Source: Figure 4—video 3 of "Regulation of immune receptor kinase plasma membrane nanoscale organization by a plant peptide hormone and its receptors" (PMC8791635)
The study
The authors image immune receptor kinases at the plasma membrane of living Arabidopsis thaliana seedlings. They ask whether the receptor kinase FERONIA (FER) and the plant peptide hormone RALF23, which FER perceives, affect how these receptors are arranged and move.

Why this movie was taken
It compares FLS2, the receptor for bacterial flagellin, with and without added RALF23, in plants with and without FER. FLS2-GFP (shown in grey), driven by its native promoter, is filmed at the surface of cotyledon epidermal cells of 5-day-old seedlings by variable angle TIRF microscopy. Four panels: top left, Col-0 (wild type); top right, Col-0 + RALF23; bottom left, fer-2 (FER knock-out); bottom right, fer-2 + RALF23. RALF23 was 1 µM; imaging was done 2–30 min after treatment. Red lines appear over the images in the movie; the caption does not explain them, but they are probably single-particle tracks. 20 frames per second; printed clock 0 to 5 s. Scale bar 2 µm.

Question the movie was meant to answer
How are FLS2-GFP particles distributed, and how do they move, in each of the four conditions?

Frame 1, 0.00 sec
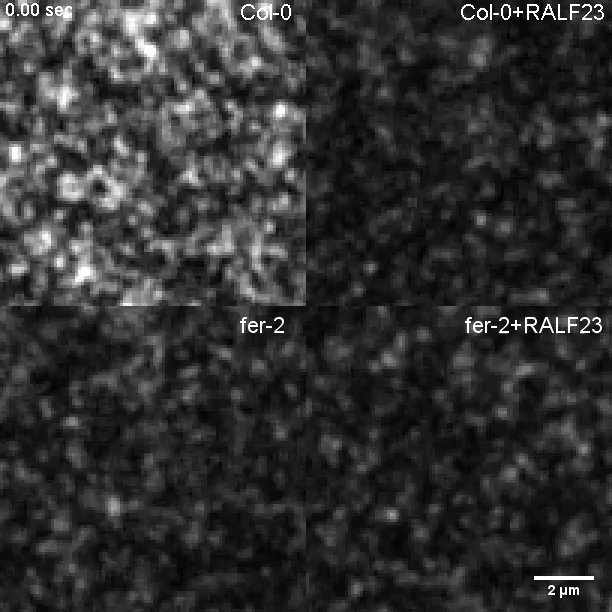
FLS2 is a receptor kinase that spans the plasma membrane of the epidermal cell. Its leucine-rich repeats face the cell wall, where they bind bacterial flagellin, and its kinase domain faces the cytosol. From other work, flagellin binding recruits the co-receptor BAK1 and starts immune signalling; FER, also at the membrane, supports this pairing, and RALF23 acting through FER weakens it (reviewed in PMC8998941). No flagellin is mentioned here, so the experiment probes how resting FLS2 is organised: does RALF23 change its clustering or diffusion, and does that require FER? The fer-2 panels test this.

At the start, FLS2-GFP is unevenly distributed in all four membranes, gathered into spots near the resolution limit of light, so each probably contains several receptors. In wild type the spots are dense and merge into patches and occasional ring-like groups. In the other three conditions the signal is about 2.5 times weaker, but peaks and gaps weaken together, so the relative contrast matches wild type (standard deviation about half the mean in every panel). That looks less like dispersed clusters than like less FLS2 at the surface, or simply different illumination or display, which brightness alone cannot separate. Untreated fer-2 already resembles RALF23-treated wild type, and RALF23 makes little obvious difference in fer-2. Mobility cannot be judged from one frame.

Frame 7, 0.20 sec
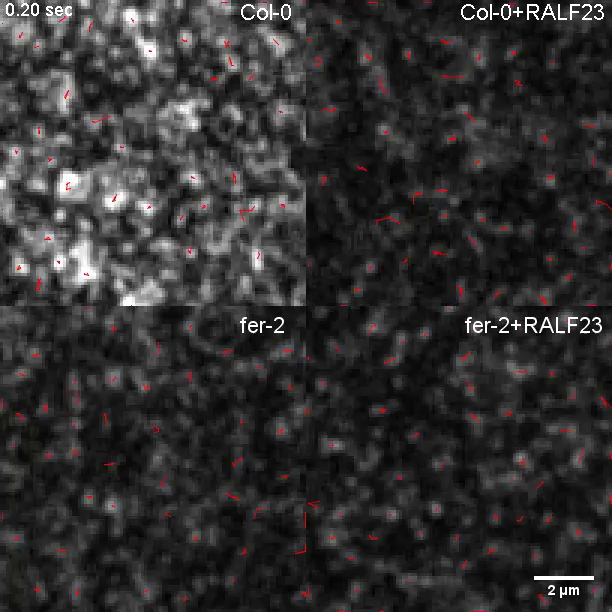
FLS2 clusters mostly jiggle in place over this first fifth of a second. In wild type, the strongest clusters persist, and their tracks, which support the idea that the red lines follow single particles, fold back within roughly 0.2 µm. That fits receptors held in small membrane domains; in other work, FLS2 diffuses slowly within confined regions, with the cell wall and cytoskeleton limiting its mobility (PMC6601011). The weaker signal between them reshuffles within 50 ms, through fast-moving receptors, overlapping spots or camera noise. One ring-like group seen at the start is already a compact spot by 0.05 s, so it was probably a chance overlap and not a stable structure.

In RALF23-treated wild type, a few particles make excursions of 0.7-0.8 µm, but untreated wild type has a couple of 0.6-0.7 µm too, so looser confinement cannot be claimed from these. In both fer-2 panels, all paths away from the panel edge stay within about 0.6 µm, with or without RALF23. With only a few steps, and dim spots easily mislinked, the conditions are not yet separable.

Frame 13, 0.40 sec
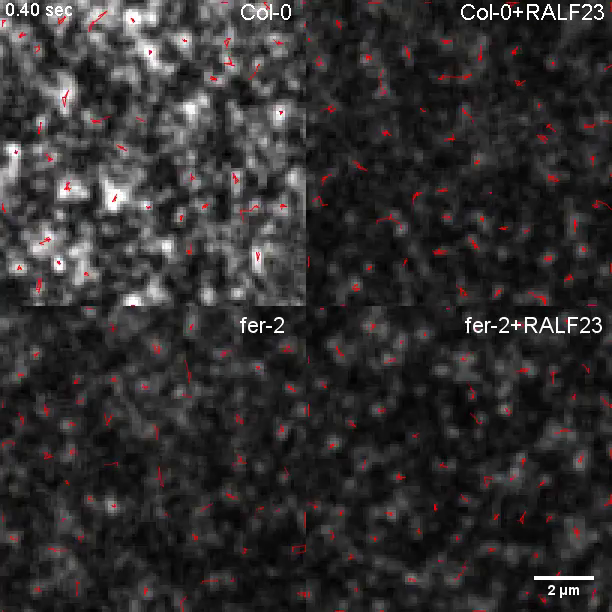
FLS2 stays largely confined in wild type: with about twice the observation time, tracks on the strongest clusters mostly get denser instead of longer, folding back over the same 0.2-0.3 µm. Free diffusion would widen them steadily, so these receptors are probably held in nanodomains, perhaps by the cell wall or neighbouring proteins. Holding is not uniform, though. A few wild-type particles cover about 0.6-0.9 µm, and one large patch dims and breaks up while its neighbours persist, through receptors dispersing or overlapping spots separating.

In RALF23-treated wild type, a few of the earlier excursions lengthen to around 0.8-1.1 µm, yet many other particles double back, so any loosening affects a subset and barely exceeds the untreated range. Untreated fer-2 has only two paths above 0.6 µm, the longest about 0.8 µm, and fer-2 with RALF23 only one, also about 0.8 µm. Nothing here shows that loss of FER sets FLS2 free, and mislinking among dim spots could produce the longest jumps in any panel.

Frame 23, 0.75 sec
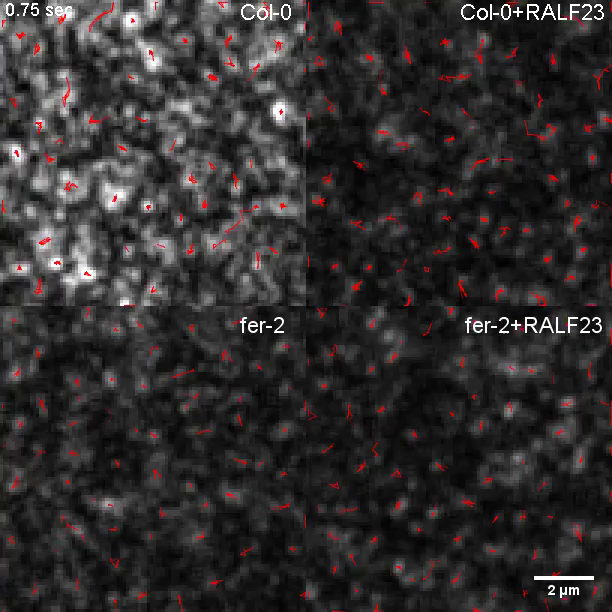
FLS2 shows two behaviours in wild type: a held population and a more mobile one. The strongest clusters remain where they were, and their tracks thicken without spreading, which strengthens the case for confinement in nanodomains. A few other particles extend their paths to 1 µm, one of them to about 1.4 µm, so long excursions are not specific to RALF23 treatment or to loss of FER. One bright, untracked patch opens into a loose ring and fades within about 0.15 s, then shows as a loose ring again at 0.70 s. Briefly overlapping spots moving apart explain this as well as receptors truly dispersing.

In RALF23-treated wild type, every earlier track site is still drawn while a few new long paths appear, so RALF23 has not freed FLS2 wholesale. In both fer-2 panels about nine in ten earlier sites also persist, now joined by new short tracks. Local holding of FLS2 over a third of a second therefore does not require FER.

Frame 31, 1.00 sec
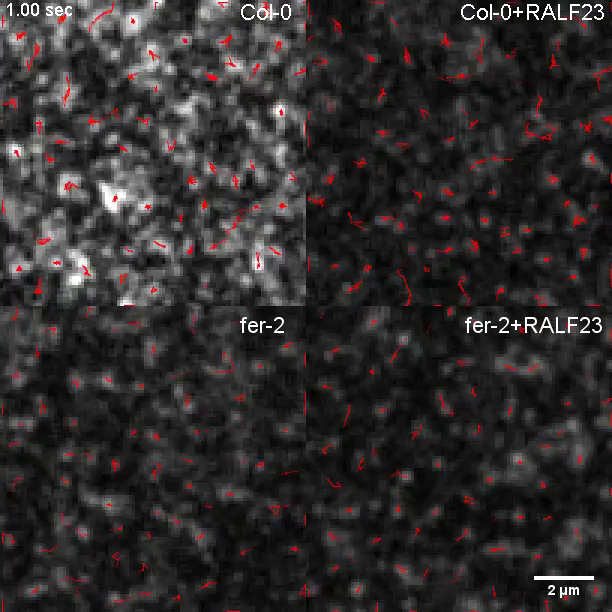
FLS2 in wild type stays in its held state, and the clusters seem to be places that keep receptors while their outlines change. The strongest cluster holds its position throughout while its surrounding signal changes shape every 50 ms. A nearby one stretches and separates into adjacent spots, perhaps because receptors shuffle within or between neighbouring nanodomains. The long wild-type path gains mainly back-and-forth steps, as if that particle has slowed or become trapped.

In RALF23-treated wild type, one particle's path lengthens to about 1.1 µm while most compact tracks persist, again suggesting that at most a subset is loosened. Another long path now bridges what were separate segments, so it may join two particles.

In both fer-2 panels about 90% of track sites carry over from a quarter of a second earlier, close to the 93% in RALF23-treated wild type. FLS2 in these similarly dim membranes is thus retained locally to a similar degree over this interval, whether or not FER is present.

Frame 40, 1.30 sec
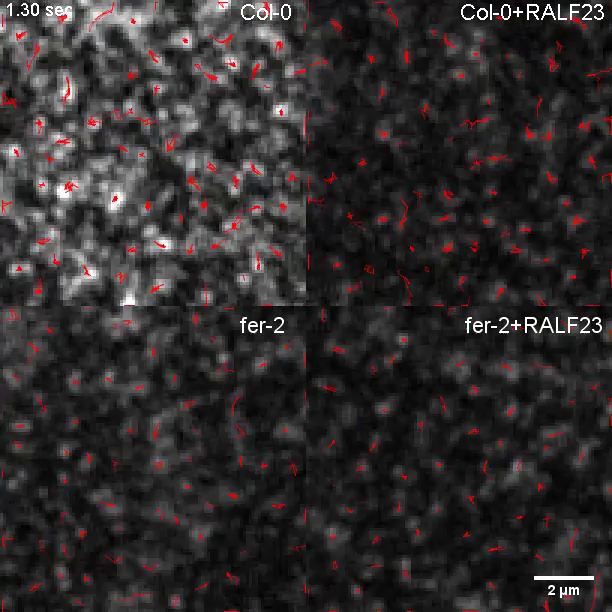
FLS2 in wild type still splits into held and mobile receptors. The brightest cluster changes outline between 50 ms frames, yet its track stays within about 0.2 µm. The held position suggests a fixed anchoring site; the quick swelling and shrinking is no larger than frame-to-frame noise, so it does not show receptors coming and going. Another cluster is stretched along its roughly 1 µm track, as if its receptors shuttle along a narrow corridor of membrane, possibly bounded by wall or cytoskeleton.

The longest wild-type paths need caution. From about 1.05 s, two separate tracks have become one faint chain about 2 µm long, so crowded particles may be mislinked. The long diagonal path has hardly grown, staying at about 1.5 µm, as if that particle is no longer exploring new membrane.

With RALF23, wild type keeps many compact tracks beside a few paths of about 1 µm, again a partial loosening at most. Both fer-2 panels keep over 80% of their track sites across this 0.3 s, RALF23 or not, against 95-100% in the wild-type panels. That slightly lower retention could mean weaker holding of FLS2 without FER, or failed detection of dim spots.

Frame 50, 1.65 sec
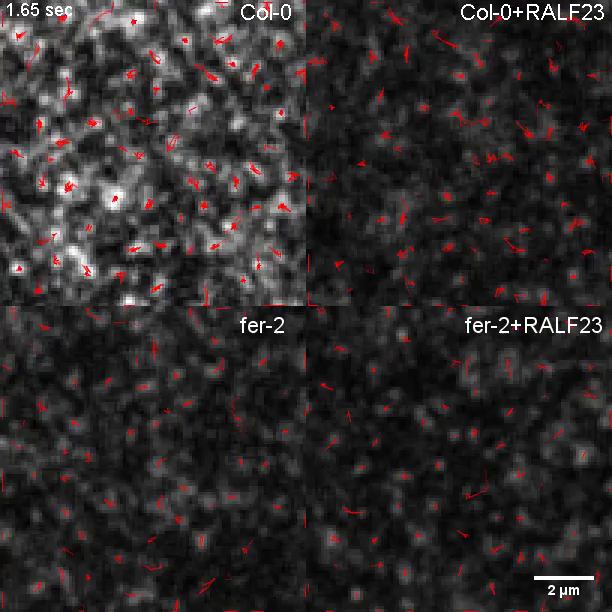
FLS2 in wild type remains anchored at its strongest sites. The brightest cluster does not shift, and most compact tracks only thicken, so confinement now holds across more than a second. A neighbouring group settles into two adjoining spots that stay side by side for about 0.2 s, perhaps paired nanodomains. The links in the two longest wild-type paths have thinned and partly faded where they lay, which suggests that old steps are no longer fully drawn. Those lengths should not be read as single receptors travelling that far.

In RALF23-treated wild type, compact tracks persist beside seven paths of 0.8-1.4 µm, against three in untreated wild type. This is the widest gap between the two so far, but still a mobile minority.

In both fer-2 panels, 80-90% of track sites are the same as 0.35 s ago, so FLS2 can be held locally without FER. One particle in fer-2 with RALF23 runs about 1 µm, turning sharply, so long excursions occur there too, unless two dim spots were joined.

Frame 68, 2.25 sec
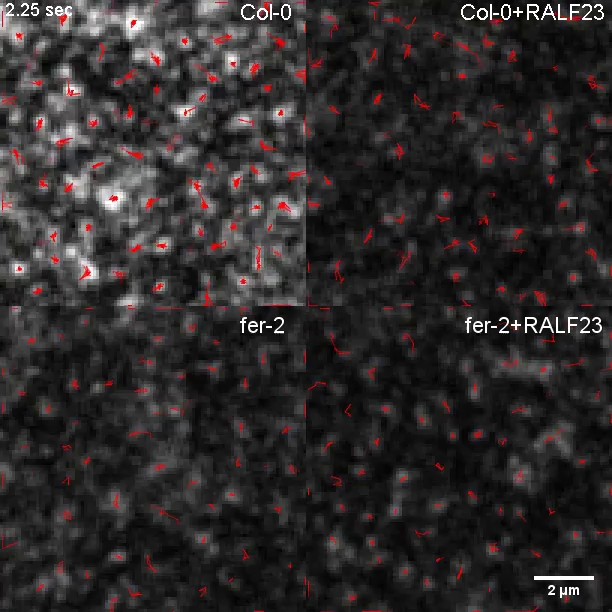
FLS2 in wild type stays anchored, and one particle seems to be captured by a held site. Where there was only a loose patch with a thin track, the signal draws into a streak at about 1.95 s, then settles into a compact spot from about 2.05 to 2.25 s, its track knotting at one end. Receptors may be gathering in a nanodomain, though overlapping particles could look similar. The brightest cluster keeps its site and, apart from single-frame swings, its brightness, so nothing indicates a lasting change in its receptor content. Two neighbouring compact tracks become joined by a link of about 0.8 µm, either a hop between domains or a linking error.

RALF23-treated wild type again mixes surviving compact tracks with new short ones and a few longer paths. Over these 0.6 s, about 30% of track sites are lost in both fer-2 panels, against about 20% in treated and 7% in untreated wild type, and the long path under RALF23 in fer-2 is gone. Without FER, FLS2 may be held for shorter times, or its dim spots may simply be lost sooner.

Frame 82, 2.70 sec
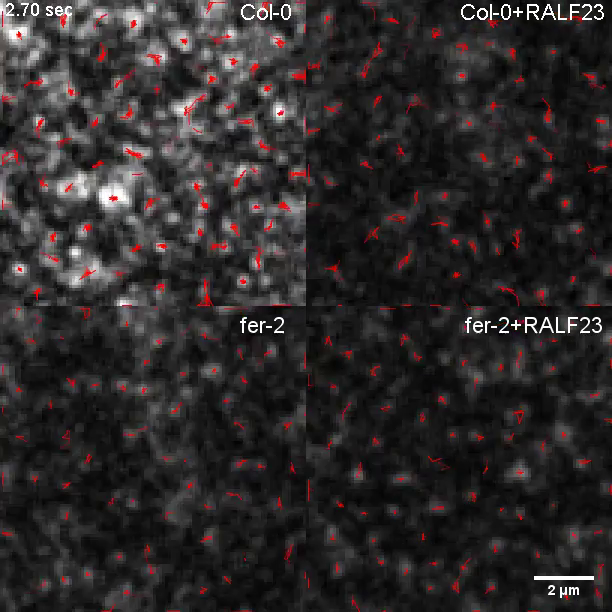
FLS2 in wild type stays held at its strongest sites while the receptor content around them changes. The brightest cluster keeps its place, its track still within about 0.2-0.3 µm. Beside it, a neighbouring site strengthens from about 2.4 s and stays bright, possibly because receptors accumulate there. Another bright cluster spreads, shows a second spot and is dimmer at 2.70 s, as if receptors leave or rearrange; changes in focus or overlapping spots could contribute.

The capture I suggested last time now looks doubtful: that compact spot loosens within 0.15 s, and its track merges with a neighbour's into a path of about 1 µm, through escape or mislinking.

In RALF23-treated wild type, one path reaches about 1.3 µm while most compact tracks persist, still only a mobile subset. Over this 0.45 s, both fer-2 panels keep about 85% of their track sites, much as in treated wild type (84%). One bright patch in fer-2 with RALF23 remains near its site, so FLS2 can stay clustered without FER.

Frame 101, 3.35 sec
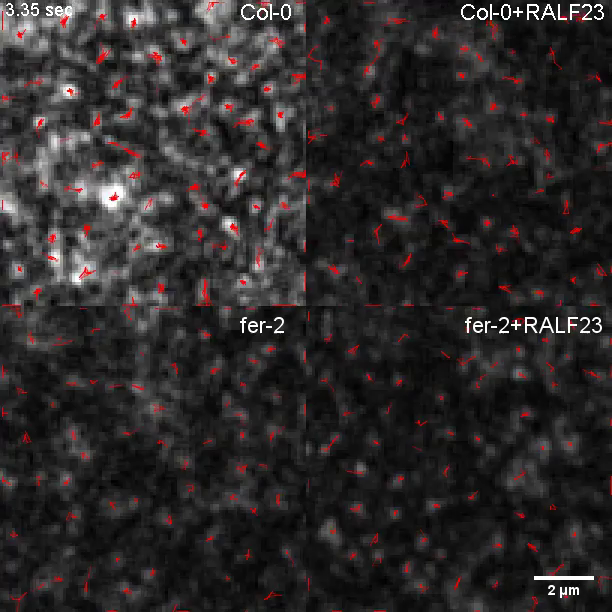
FLS2 sites in wild type hold their positions, while the amount of receptor at some of them rises and falls. The brightest cluster keeps its track within about 0.2-0.3 µm, and its dim frames at 2.90 and 3.25 s recover at once, so they need not mean receptor loss. Its neighbour does fade from about 2.85 s, ending an accumulation that lasted roughly 0.4 s. The cluster once stretched along a 1 µm corridor has become a compactly tracked spot and stays moderately bright from 2.80 s, perhaps because its receptors settled. A lower group resolves into two strong adjoining spots at 3.25 s. This fits fixed domains, some with changing occupancy, though focus and overlapping spots could contribute. A mobile particle's path stretches to about 1.3 µm, while the earlier 0.8 µm link between two compact tracks is gone, making a real hop less certain.

With RALF23, wild type keeps most compact tracks, while its earlier 1.3 µm path thins. Both fer-2 panels lose about 30% of their track sites over 0.65 s, against about 15% in either wild-type panel. The bright patch under RALF23 loosens into diffuse signal from about 2.85 s, although a smaller spot nearby stays put.

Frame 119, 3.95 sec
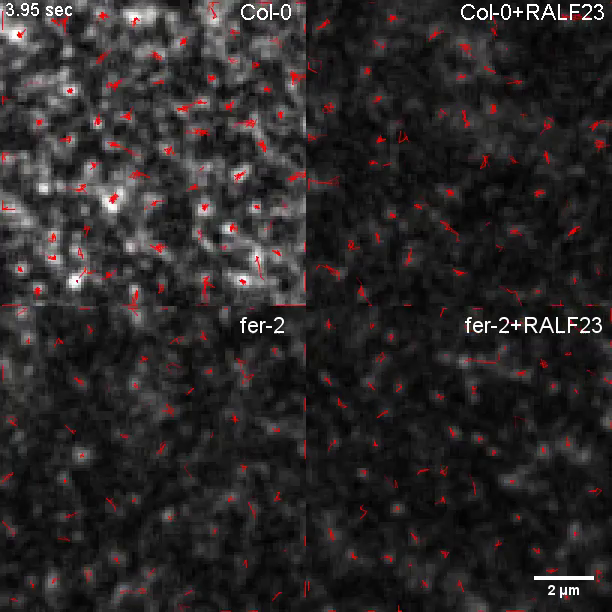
FLS2 in wild type keeps its anchored sites while one larger group begins to lose its receptor signal. The brightest cluster puts out a side arm toward a neighbouring spot at about 3.55 s, turns diffuse, then partly tightens again, its track still within 0.2-0.4 µm. Receptors may be exchanging with the surrounding membrane, though overlapping spots could look the same. The lower group dims by roughly a third between about 3.4 and 3.95 s, more than the panel as a whole fades. Beside its older track, a compact spot is strong at 3.50 s, dips at 3.60-3.65 s and is strong again from 3.70 s, so some receptors may have gathered at an adjoining position while the rest dispersed. One path runs back and forth over about 1 µm, suggesting a looser corridor or two linked neighbours.

In RALF23-treated wild type, compact tracks persist while earlier long paths disappear and another of about 0.9 µm appears.

Both fer-2 panels lose about 30% of their track sites in 0.6 s, against 20% in treated wild type. One spot in untreated fer-2 is brighter from about 3.45 s and stays so for about 0.5 s, and many sites persist under RALF23. FER is therefore not essential for brief local retention.

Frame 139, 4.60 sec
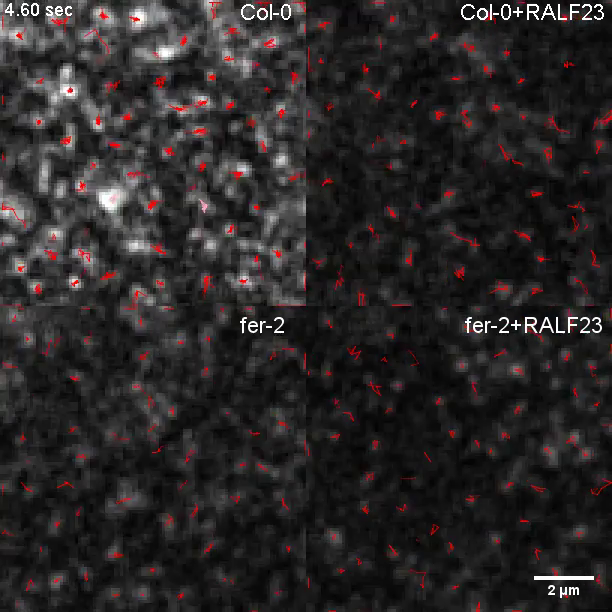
FLS2 in wild type remains gathered at its strongest site while the lower group stays depleted. The brightest cluster is spread and dim at 4.05 s, recovers from 4.10-4.30 s and ends broad and intense, still at the same position, though focus or overlapping spots could shape this. The lower group, which dimmed earlier, stays at little more than half its 3.0 s brightness, a loss well beyond the general fading. Its receptors have probably dispersed or left the plane of focus. Two tracks, including the brightest cluster's, are drawn paler at 4.60 s but stay in place; at the other one, the spot itself has gone dim, so its receptors may have dispersed, bleached or left focus.

In RALF23-treated wild type, most compact tracks persist beside a few paths of 0.9-1.1 µm, still a minority. Turnover is higher in both fer-2 panels, where nearly 40% of track sites are lost in 0.65 s, against 16% in treated wild type. Shorter holding of FLS2 without FER would fit this, as would poorer detection of bleaching spots. Under RALF23, a group of brighter spots stays in roughly the same region throughout, again showing local clustering without FER.

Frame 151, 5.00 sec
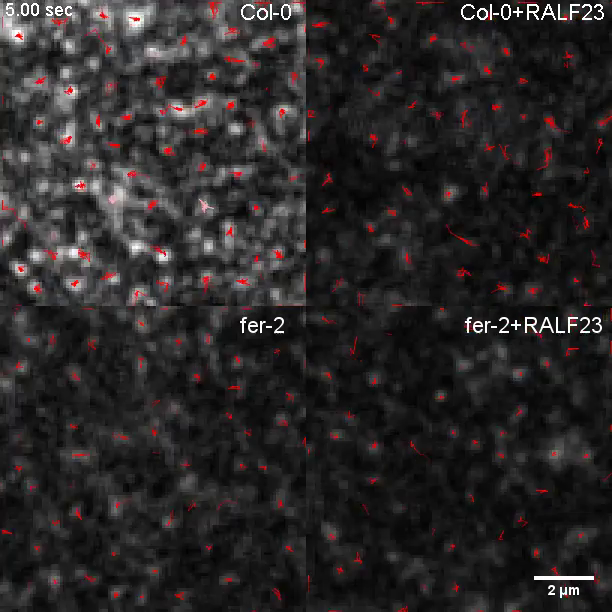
FLS2 in wild type ends the movie still held at fixed sites. The brightest cluster turns diffuse at about 4.80 s, is compact again at 4.85 s and is dim and spread at 5.00 s, while its track stays within about 0.2-0.3 µm. Position is the constant here; over five seconds the cluster loses about 15% of its signal, no more than the whole panel, so fading GFP explains it without loss of receptors. The two paler tracks stay pale and one still grows a new branch, so paleness is probably a drawing choice.

In RALF23-treated wild type, a compact spot is strong at one site in several frames from about 4.70 s, so treated membrane can still cluster FLS2, while a path of about 1.3 µm shows the mobile minority. In 0.4 s the fer-2 panels lose 20-30% of their track sites, against about 10% in the wild-type panels. Overall, long paths are as common in untreated as in RALF23-treated wild type. The difference lies in persistence: after one second the spot pattern keeps about 76% of its similarity in untreated wild type, 61% with RALF23 and 58% in untreated fer-2. The 71% in fer-2 with RALF23 shows no further loss. This fits RALF23 shortening FLS2 retention through FER, but one dim field per condition leaves it unproven.

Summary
FLS2, the flagellin receptor, gathers in small clusters in the epidermal plasma membrane. From other work, FER supports its pairing with BAK1, and RALF23 weakens this through FER (PMC8998941). No flagellin was mentioned here, so this is probably resting FLS2.

At 0.00 s, wild-type clusters are bright and crowded, while the other three membranes are about 2.5 times dimmer with the same relative contrast. By 0.75 s, the strongest wild-type clusters stay within about 0.2-0.3 µm while a minority travel 1 µm or more. The brightest cluster keeps its site to 5.00 s; its frame-to-frame flicker is no more than noise, and its slow 15% loss matches general fading. Some neighbouring sites do change: one gains signal from 2.4 to 2.8 s, and a lower group loses nearly half its signal, mostly between 3.4 and 4.0 s.

RALF23-treated wild type keeps many compact tracks beside some 0.8-1.4 µm paths. In fer-2, with or without RALF23, tracks are short and lost sooner, yet most sites survive from one moment to the next. The anchor is not visible; in other work, the cell wall and cytoskeleton limit FLS2 mobility (PMC6601011).

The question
Partly. FLS2 forms spots in all four conditions, mostly confined with a mobile minority. Brightness does not report clustering here: in companion movies, RALF23-treated wild type and fer-4, another FER mutant, are not dimmer than wild type. Long paths do not separate the wild-type panels either: 2-3% exceed 0.8 µm with or without RALF23, and almost none do in fer-2, partly because tracks there end sooner. Persistence separates them better. After 1 s the spot pattern keeps about 76% of its similarity in wild type, 61% with RALF23, 58% in fer-2 and 71% in fer-2 with RALF23. RALF23 thus seems to shorten FLS2 retention only when FER is present, and untreated fer-2 already resembles treated wild type. In the slower companion movies the mobility effect is plainer: after 20 s, tracks wider than 0.6 µm rise from 6% to 40% with RALF23 in wild type, but stay at 38% and 30% in fer-4. Each movie is a small field, so diffusion and cluster density need quantification across many cells.

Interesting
1. The brightest wild-type cluster holds position and relative brightness for 5 s, while sites around it gain or lose signal over a few tenths of a second. Domains may differ in how firmly they keep FLS2. Confidence is high for the fixed position, low for exchange at the other sites. Sparse photoactivatable FLS2 beside a nanodomain marker, or photobleaching of single clusters, would test it.

2. Track sites are lost faster in fer-2 than in RALF23-treated wild type (about 40% against 28% after 1 s), although both are dim. The spot pattern itself does not agree: it fades similarly in untreated fer-2 and no faster in fer-2 with RALF23. Part of the track loss may therefore be poor detection. Confidence in a FER effect beyond RALF23 is low. Dwell times should be compared at matched brightness and density, with FER complementation and longer RALF23 treatment.

3. In fer-2 with RALF23, a loose group of brighter spots stays in one region from 0.75 to 5.00 s while individual spots change. A micrometre-scale membrane region might favour FLS2 without FER, or the membrane may simply lie closer to the coverslip there. Confidence is low. A uniform membrane dye or second membrane protein imaged alongside would separate these, and cytoskeletal drugs could test for a boundary.

